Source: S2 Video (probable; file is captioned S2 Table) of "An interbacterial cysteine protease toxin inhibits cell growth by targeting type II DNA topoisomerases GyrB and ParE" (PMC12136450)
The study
The authors examine Cpe1, a predicted papain-like cysteine protease effector of Escherichia coli linked to contact-dependent competition between bacteria, and its partner immunity protein Cpi1.

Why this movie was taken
The four movies compare E. coli with an empty vector, the Cpe1 toxin domain (Cpe1tox), a catalytic-cysteine mutant (C362A), or Cpe1tox plus Cpi1. This one is probably Cpe1tox alone; no label in the frames confirms it. Live cells, probably lab strain BL21(DE3), sit on a 1.5% agarose pad containing arabinose (induces Cpe1tox), IPTG (induces Cpi1 where present) and antibiotics. Single panel, phase contrast, 60x objective, no fluorescent marker. One image every 10 min; the printed clock runs from 00:00:00 to 00:02:30, read as days:hours:minutes (2.5 h, 16 frames). Scale bar 2 µm.

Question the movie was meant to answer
How do the growth, division and shape of the cells behave over time under the induced condition?

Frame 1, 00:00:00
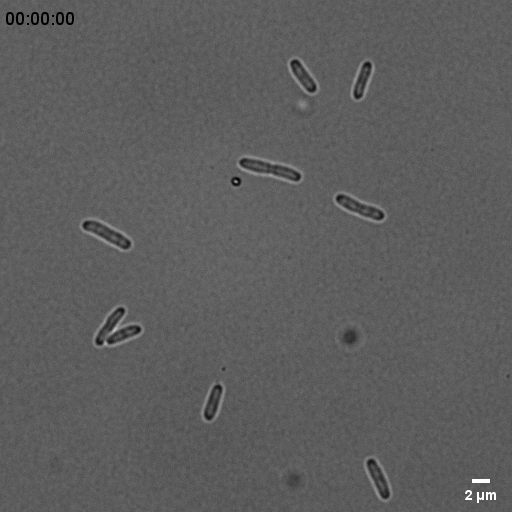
These E. coli are probably still growing and dividing normally, with little sign yet of the toxin. A rod-shaped cell lengthens by inserting new peptidoglycan along its side wall while it replicates and separates its chromosomes. FtsZ then assembles a division machine at midcell, which builds the septum and yields two daughters. Elongation and division are therefore separable, and an inhibitor can stop one without the other.

The experiment probably induces the Cpe1 toxin domain from an arabinose promoter without its immunity protein, Cpi1. A papain-like protease uses its catalytic cysteine to cut other proteins, so damage should build up as enzyme accumulates and substrates are lost. Unlabelled phase contrast cannot identify those substrates, but it can show whether cells stop growing, lyse, or elongate without dividing.

The nine separate rods span about 4 to 7 µm, as expected of an unsynchronised population: short cells are probably newborn, and long ones are nearing division. The longest has a clear midcell constriction, so its division machinery had already been at work, and its neighbour shows a shallower waist. Two rods touching at one end are probably recent sisters. All have smooth outlines and dense interiors, with no sign of lysis. Whether they are actively growing needs later frames.

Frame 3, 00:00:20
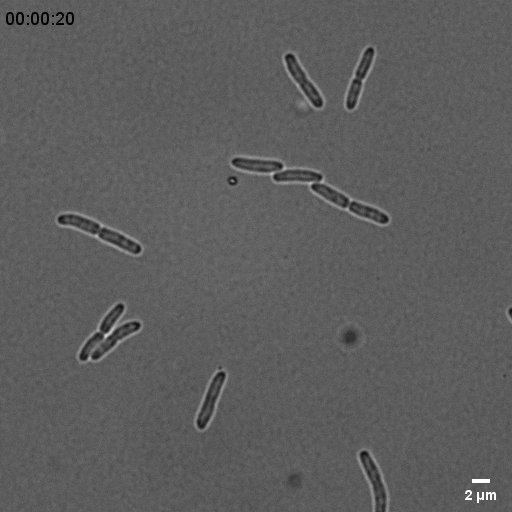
The cells are growing fast and still completing division, so any toxin present has not yet blocked either process. Undivided rods lengthen from about 4 to 7 µm in 20 min, which implies a doubling time of roughly 30 min, so wall synthesis is clearly active.

The longest rod splits first, by 10 min. Its daughters keep elongating and slide past each other, showing that they have separated. Its neighbour deepens its waist and then also divides, leaving four cells in a chain. The rod to their left and two shorter rods start with little or no waist and reach deep constriction or apparent separation by 20 min. Their division machinery must therefore have worked during the recording, although FtsZ rings could already have been in place.

Others lag: some have only a shallow waist, and the lowest rod lengthens without an obvious constriction. That is ordinary cell-cycle variation so far. Cpe1tox has probably not accumulated enough to act, but a control strain would look the same.

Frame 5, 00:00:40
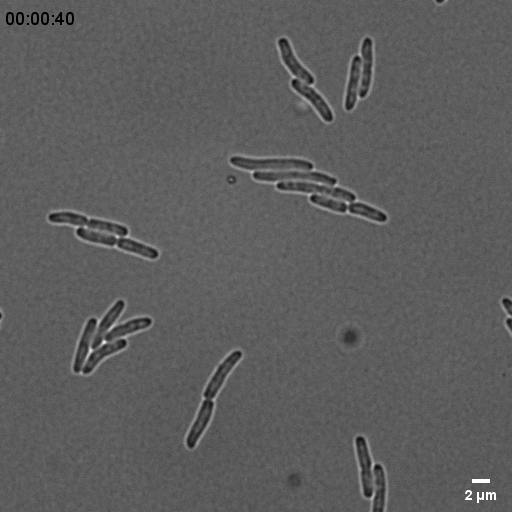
The cells are still elongating quickly, but completion of division is becoming uneven, a possible first hint that division is falling behind growth. The rods that lagged at 20 min have all caught up: the shallow-waisted ones and the lowest rod complete or nearly complete a septum by 30 min. Both left-hand sisters then divide again, giving four cells of about 4.5 µm, so septum formation still works in many cells.

In the central group, only the end cell has divided again. Its sister and the two daughters of the first cell to divide have grown from about 5–5.6 to 9 µm without a deep constriction. That matches the earlier 25–30 min doubling time, so wall synthesis and biomass production look unimpaired.

If Cpe1tox is accumulating, it may be starting to interfere with division or with chromosome segregation upstream of it. However, other cells divided at about the same length, so late but normal division remains possible. No cell bulges or lyses.

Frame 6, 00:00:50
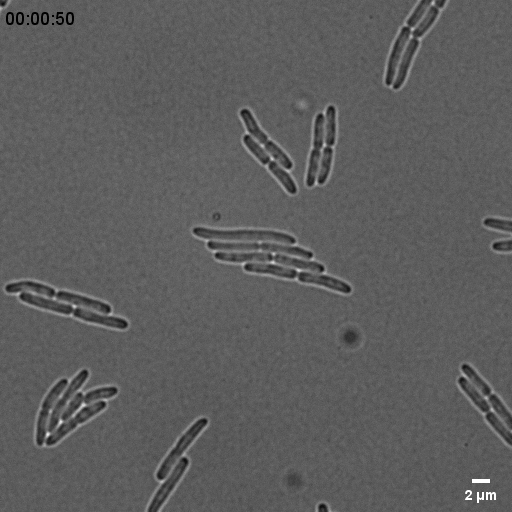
Division is still working in most cells, so the lag suspected at 40 min now looks largely like late division rather than a block. Two of the three 9 µm rods in the central group now have a septum or deep constriction at midcell, giving daughters of nearly 6 µm. Both upper pairs have become sets of four, with cells of about 4 µm, and the lower-left cluster shows new constrictions and separations. These cells have therefore built septa, with FtsZ and the downstream wall enzymes still functioning.

The exception is the remaining long central rod, which has grown to about 11 µm without a clear waist. It keeps adding wall while its septum is missing, which could be early toxin interference or simply a chance delay in one cell. The left group and lowest visible pair also lengthen by roughly a quarter to a third, so growth remains fast. The field has shifted, so rods appearing at its edges are not new progeny.

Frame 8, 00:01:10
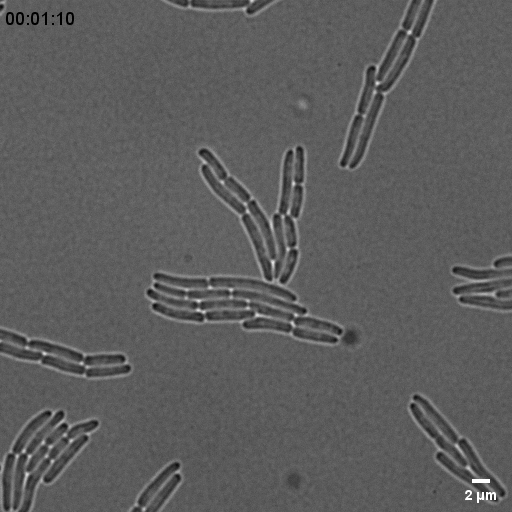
Septa are still being completed everywhere, so there is no general division block, but division is already running slightly behind growth. The 11 µm central rod, flagged as possible toxin interference, completes a septum by 60 min, so its delay was temporary. Its septum sits off-centre, leaving daughters of roughly 5.5 and 8 µm. In E. coli, the Min system and nucleoid occlusion normally steer FtsZ to midcell, so this misplacement may reflect unevenly spaced chromosomes in an overlong cell, but one case proves little.

The central group goes from about seven cells to about thirteen, and the left group and lower-left cluster also divide. In the upper pairs, cells of about 4 µm reach about 7 µm in 20 min, keeping the earlier doubling time.

Sisters are less synchronous: some have divided, while others remain single at 7–9 µm, and the larger daughter of the former long rod is nearly 10 µm without a clear waist. In the companion empty-vector movie at this time, measured cells are only about 3.5–6 µm, so ordinary variation is a poor explanation and a mild, uneven division delay is more likely. No cell visibly lyses. Cpe1tox has not stopped growth or septation.

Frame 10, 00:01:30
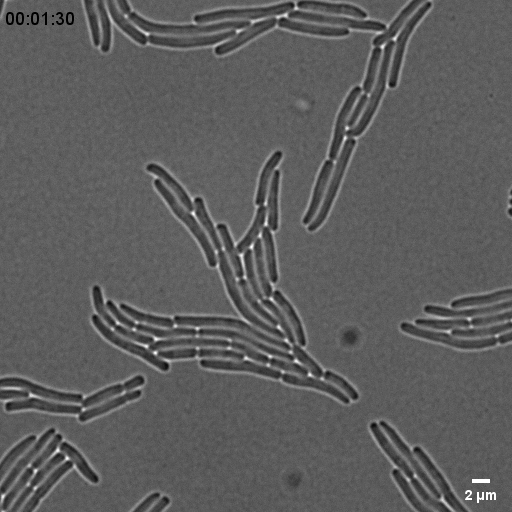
Growth continues while division becomes increasingly uneven, so the mild delay of 01:10 is growing into a partial division defect. The larger daughter of the former 11 µm rod has grown from nearly 10 to about 13 µm with no clear waist, and its neighbour has reached about 11 µm. In the upper-right chain, one of two side-by-side cells of similar length has divided, while the other has become an undivided rod of nearly 12 µm.

The block is not general: the central horizontal stack goes from about thirteen to seventeen cells. In the left group, an end cell divides off-centre, leaving a polar daughter only 2–3 µm long.

The cell interiors are also becoming smoother. Their mottling along the midline has dropped by about a sixth since 01:10, whereas cells of the empty-vector, C362A and Cpi1 movies keep theirs. In other work the nucleoid is less dense than the surrounding cytoplasm and can look light in phase contrast (PMC11205073), so chromosome organisation is probably changing, although this is not a DNA stain. Cells that struggle to separate chromosomes could delay division because nucleoid occlusion or SOS-induced SulA would hold back FtsZ without stopping wall synthesis. Direct damage to the division machinery remains possible. No visible cell lyses. Other 10–13 µm rods have entered at the top, but their histories are unknown.

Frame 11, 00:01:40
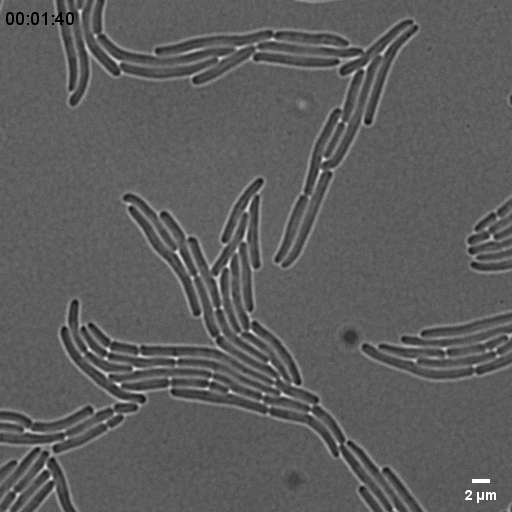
Septum placement is becoming as irregular as timing, while growth stays fast: the two processes are loosely coupled rather than division being blocked. The former 13 µm central rod reaches about 16 µm, still without a clear septum, and the long rod at the upper left of that group grows from about 11 to 14 µm.

Yet another central rod of about 12 µm divides near its middle into daughters of roughly 7 and 8 µm, and a 6 µm cell beside these filaments splits into two of only about 3 µm. In the left group, a second cell pinches off a 2 µm polar daughter, and a cell within the stack also divides off-centre. The misplacement first noted at 01:10 therefore recurs.

Working FtsZ is evidently available, so its positioning by chromosomes or Min may be failing, perhaps because Cpe1tox disturbs chromosome segregation. DNA content is unseen, so whether the smallest daughters are anucleate is unknown. No visible cell lyses.

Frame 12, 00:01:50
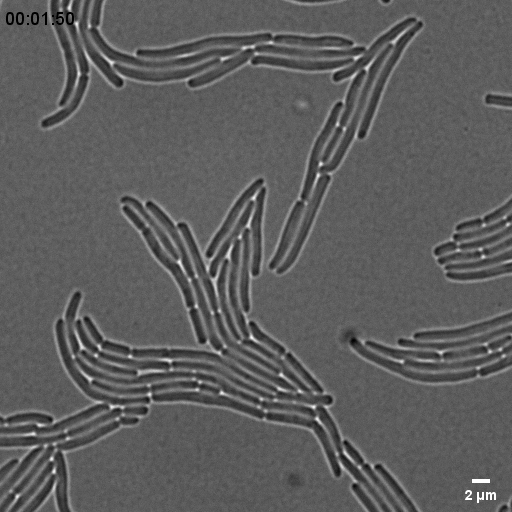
Long, delayed rods are now dividing near their ends. The filament at the upper left of the central group, about 14 µm long, has divided at two sites within 10 min, giving end cells of roughly 3 and 4 µm and a middle cell near 10 µm. The former 16 µm rod now shows a constriction about 4 µm from one pole, so its division was delayed rather than abolished. A rod at the lower right also releases a 3 µm end cell, while its 8 µm neighbour splits near the middle.

I would therefore qualify my suggestion that FtsZ positioning is failing. In other E. coli filaments, Min oscillation forms several permissive zones and FtsZ assembles between chromosomes, so off-centre septa may simply follow from excess length. Initial delay, perhaps from Cpe1tox disturbing chromosome segregation, could be the primary defect.

Several undivided rods lengthen by only about 10–20%, possibly slower than before. No visible cell lyses.

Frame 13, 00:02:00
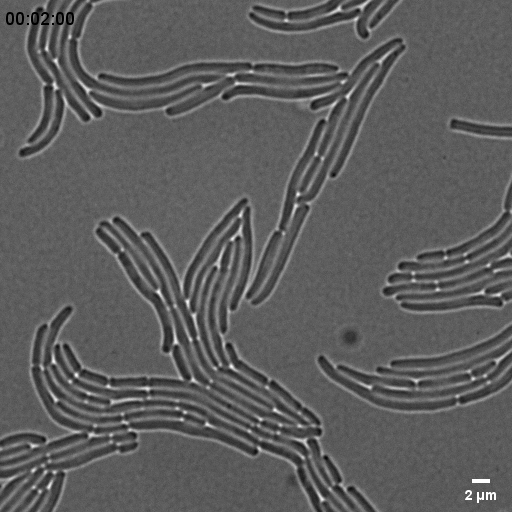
Cell fates are diverging: long cells still grow and sometimes divide, while several of the shortest daughters have almost stopped growing. The outermost rod at the left end of the central stack, about 16 µm long, divides at two sites into cells of roughly 4, 9 and 4 µm. The constriction 4 µm from the neighbouring filament's pole has become a clear septum, and a rod in the upright fan cuts off a 3 µm tip. Late septa near the ends are therefore recurrent.

The 2–3 µm polar daughters in the left group and the 3 µm end cell released last interval barely lengthen, yet that end cell's 10 µm sibling reaches about 12 µm. This suggests that some short cells lack an intact chromosome, as anucleate cells soon run short of new transcripts. It modestly supports a segregation fault, though DNA remains unseen.

An upper filament extends from about 15 to 17 µm without a septum. Growth of 10–20% in long rods confirms some slowing. No visible cell lyses.

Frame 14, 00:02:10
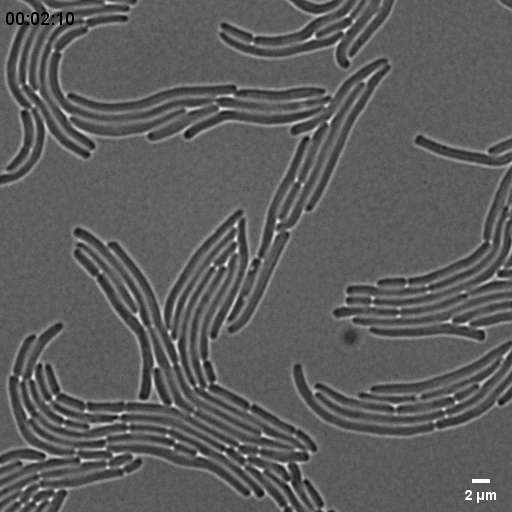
One cell has now lost its internal integrity, the first clear damage in this movie. At the lower end of the upper-right chain, a rod that was about 8 µm long and evenly dense has shrunk to about 7 µm, narrowed, and broken into dense patches separated by phase-light gaps. Shrinkage with gaps suggests that the envelope has been breached, turgor has been lost and the cytoplasm is leaking or retracting. The long rod beside it stays evenly dense, so a general osmotic shock is unlikely. Cpe1tox-related damage is possible, but one cell could also be chance death.

Elsewhere, long cells keep adding wall while clear new septa are few: the upper filament reaches nearly 19 µm undivided, and the outer rod of the upright fan grows from about 12.5 to 14.5 µm. The 2–3 µm polar daughters of the left-facing stack hardly lengthen, still consistent with, but not proof of, missing chromosomes.

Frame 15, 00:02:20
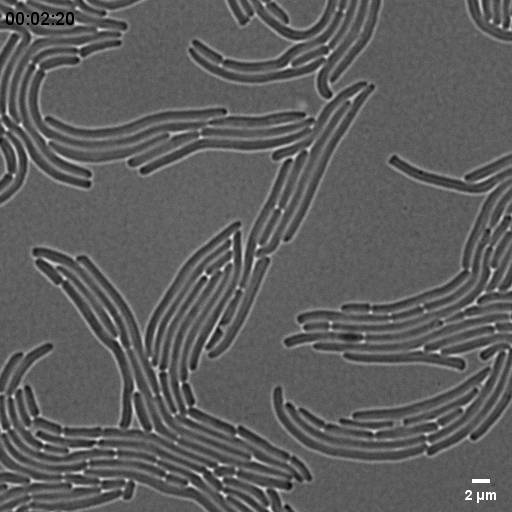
The damaged cell has not recovered, while most of the colony still grows and some cells still divide. The broken rod in the upper-right chain is now two separated dense pieces of about 4 and 2.5–3 µm, the smaller shrunken and irregular, so its envelope breach looks permanent. The 12 µm rod beside it stays intact but does not measurably lengthen. In the lower-right group, a thin 6 µm cell stands apart from its neighbour by a light gap that widens from about 0.9 to 1.3 µm. A septum already lay there at 02:10, so the gap more probably marks new poles separating after division than turgor loss, although the thin cell itself has stopped elongating. The dark patch in the right-hand stack is a fixed optical spot, not damage.

Septation persists: a 9 µm rod beside that thin cell cuts off an end cell of about 3 µm, and a fan filament cuts off one of about 4.5 µm. The upper filament passes 20 µm undivided. A 3 µm end cell does not grow, while its long sibling gains nearly a fifth, still fitting uneven chromosome inheritance. The effect of Cpe1tox therefore appears patchy, perhaps reflecting different doses per cell.

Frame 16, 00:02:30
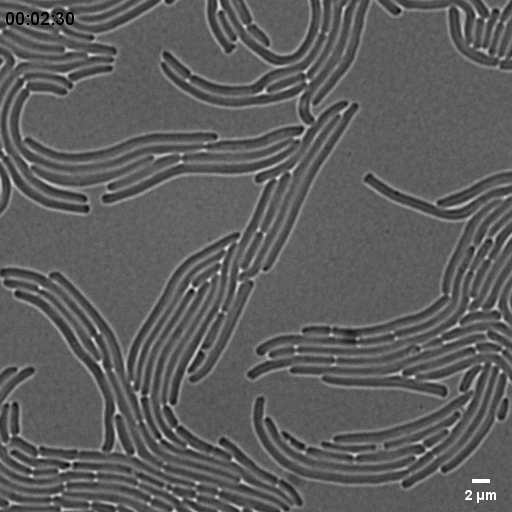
By 2.5 h, these cells still elongate far more reliably than they divide, with scattered cell death. A left-fork filament grows from about 18 to 21 µm and slides past its former end cell, which is still only about 3.5 µm long. The fan's outer rod reaches about 20 µm. Septation persists in the central stack, where a rod separates from its neighbour by a fresh gap, leaving a cell of about 6.5 µm. The short cells near the fan's base and at the left edge barely lengthen, still consistent with missing chromosomes.

In the lower-right group, the end cell of about 3 µm cut off in the last interval now looks beaded and slightly shrunken, so its envelope has probably failed. The thin cell next to it keeps its length and its gap does not widen further, so it shows no damage. The broken rod is unchanged, and its 12 µm neighbour remains stalled.

Filaments plus stalled short cells, with smoother interiors than at the start, fit a Cpe1tox effect on chromosome maintenance, perhaps through topoisomerase loss. In other work, enzymes that inactivate the topoisomerase subunit ParE make E. coli filamentous, with unsegregated nucleoids in some cases (PMC7479194). The empty-vector, C362A and Cpi1 movies instead become nearly confluent with short cells by this time, so catalytic activity matters and Cpi1 counters it. The target itself needs DNA staining and biochemical tests.

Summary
E. coli elongates by adding side-wall peptidoglycan and divides by a separate FtsZ-based septum, normally placed at midcell by Min and nucleoid occlusion. In these cells, which match the movie labelled Cpe1tox, the two processes drift apart. From 0 to 50 min, rods of 4–7 µm grow with a doubling time near 25–30 min, and nearly all complete septa. The exception, an 11 µm rod at 50 min, divides off-centre by 60 min. By 70 min many cells are longer than the 3.5–6 µm of empty-vector cells. From 90 to 100 min, undivided rods reach 12–16 µm while some neighbours still divide, and a few septa fall near poles. By 110–120 min, long cells divide near their ends, several 2–4 µm daughters nearly stop growing, and elongation slows modestly; a late filament doubles in about 45 min. One cell loses its integrity at 130 min, and another probably does by 150 min. By then many cells are filaments of up to about 20 µm, still dense inside. Division is therefore delayed and misplaced rather than abolished. A gradual loss of proteins needed for chromosome maintenance, as Cpe1tox accumulates, could explain this but was not observed directly.

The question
Under the induced condition, cells keep growing while division becomes late, uneven and often off-centre, so the population shifts from short rods to a mixture of filaments and small cells. Death is rare within 2.5 h. The movie answers the descriptive question clearly: 00:00:00 and 00:00:50 show near-normal growth and division, 00:01:40 and 00:02:00 show filaments and near-pole septa, and 00:02:30 shows the final mixture. The companion movies answer much of the causal question. With an empty vector, with C362A, or with Cpi1 added, cells stay short and nearly fill the field by 2.5 h. The same domain without its catalytic cysteine therefore does not filament cells, which argues against the medium, illumination or simple overexpression as the cause, provided C362A is expressed at a similar level. The substrate is not shown by any of them.

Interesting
1. Short end cells stall. Several 2–4 µm daughters from near-pole septa barely lengthen after 110 min while their long siblings grow. They may lack an intact chromosome. I am fairly sure of the stalling but unsure of its cause. HU-GFP or DAPI imaging, with lineage tracking, would test it.

2. Cell interiors lose their mottling. Density variation along the cell midline falls by roughly 40% between 60 and 150 min, while the three companion movies show no comparable fall up to 110 min. The nucleoid is less dense than cytoplasm (PMC11205073), so chromosome organisation may be changing. I am fairly sure of the change, less so of its meaning, because focus and cell width could contribute. A DNA stain would test it.

3. Response differs between neighbouring lineages. The central horizontal stack keeps producing shorter cells, while the upper groups become filaments. Toxin dose may vary, since arabinose promoters can respond all-or-none at limiting inducer, or early chance damage may be inherited. I am moderately sure of the difference, less so of its cause. A reporter co-expressed with Cpe1tox would relate dose to cell length.

4. Death is isolated. The broken rod at 130 min lies beside an intact 12 µm cell that has stopped growing, and the second probable case is a 3 µm end cell that beads within 10 min of being cut off. Death could follow unrepaired DNA damage or envelope failure, or be chance. My confidence is low. Propidium iodide with an SOS reporter, compared with C362A, would test this.

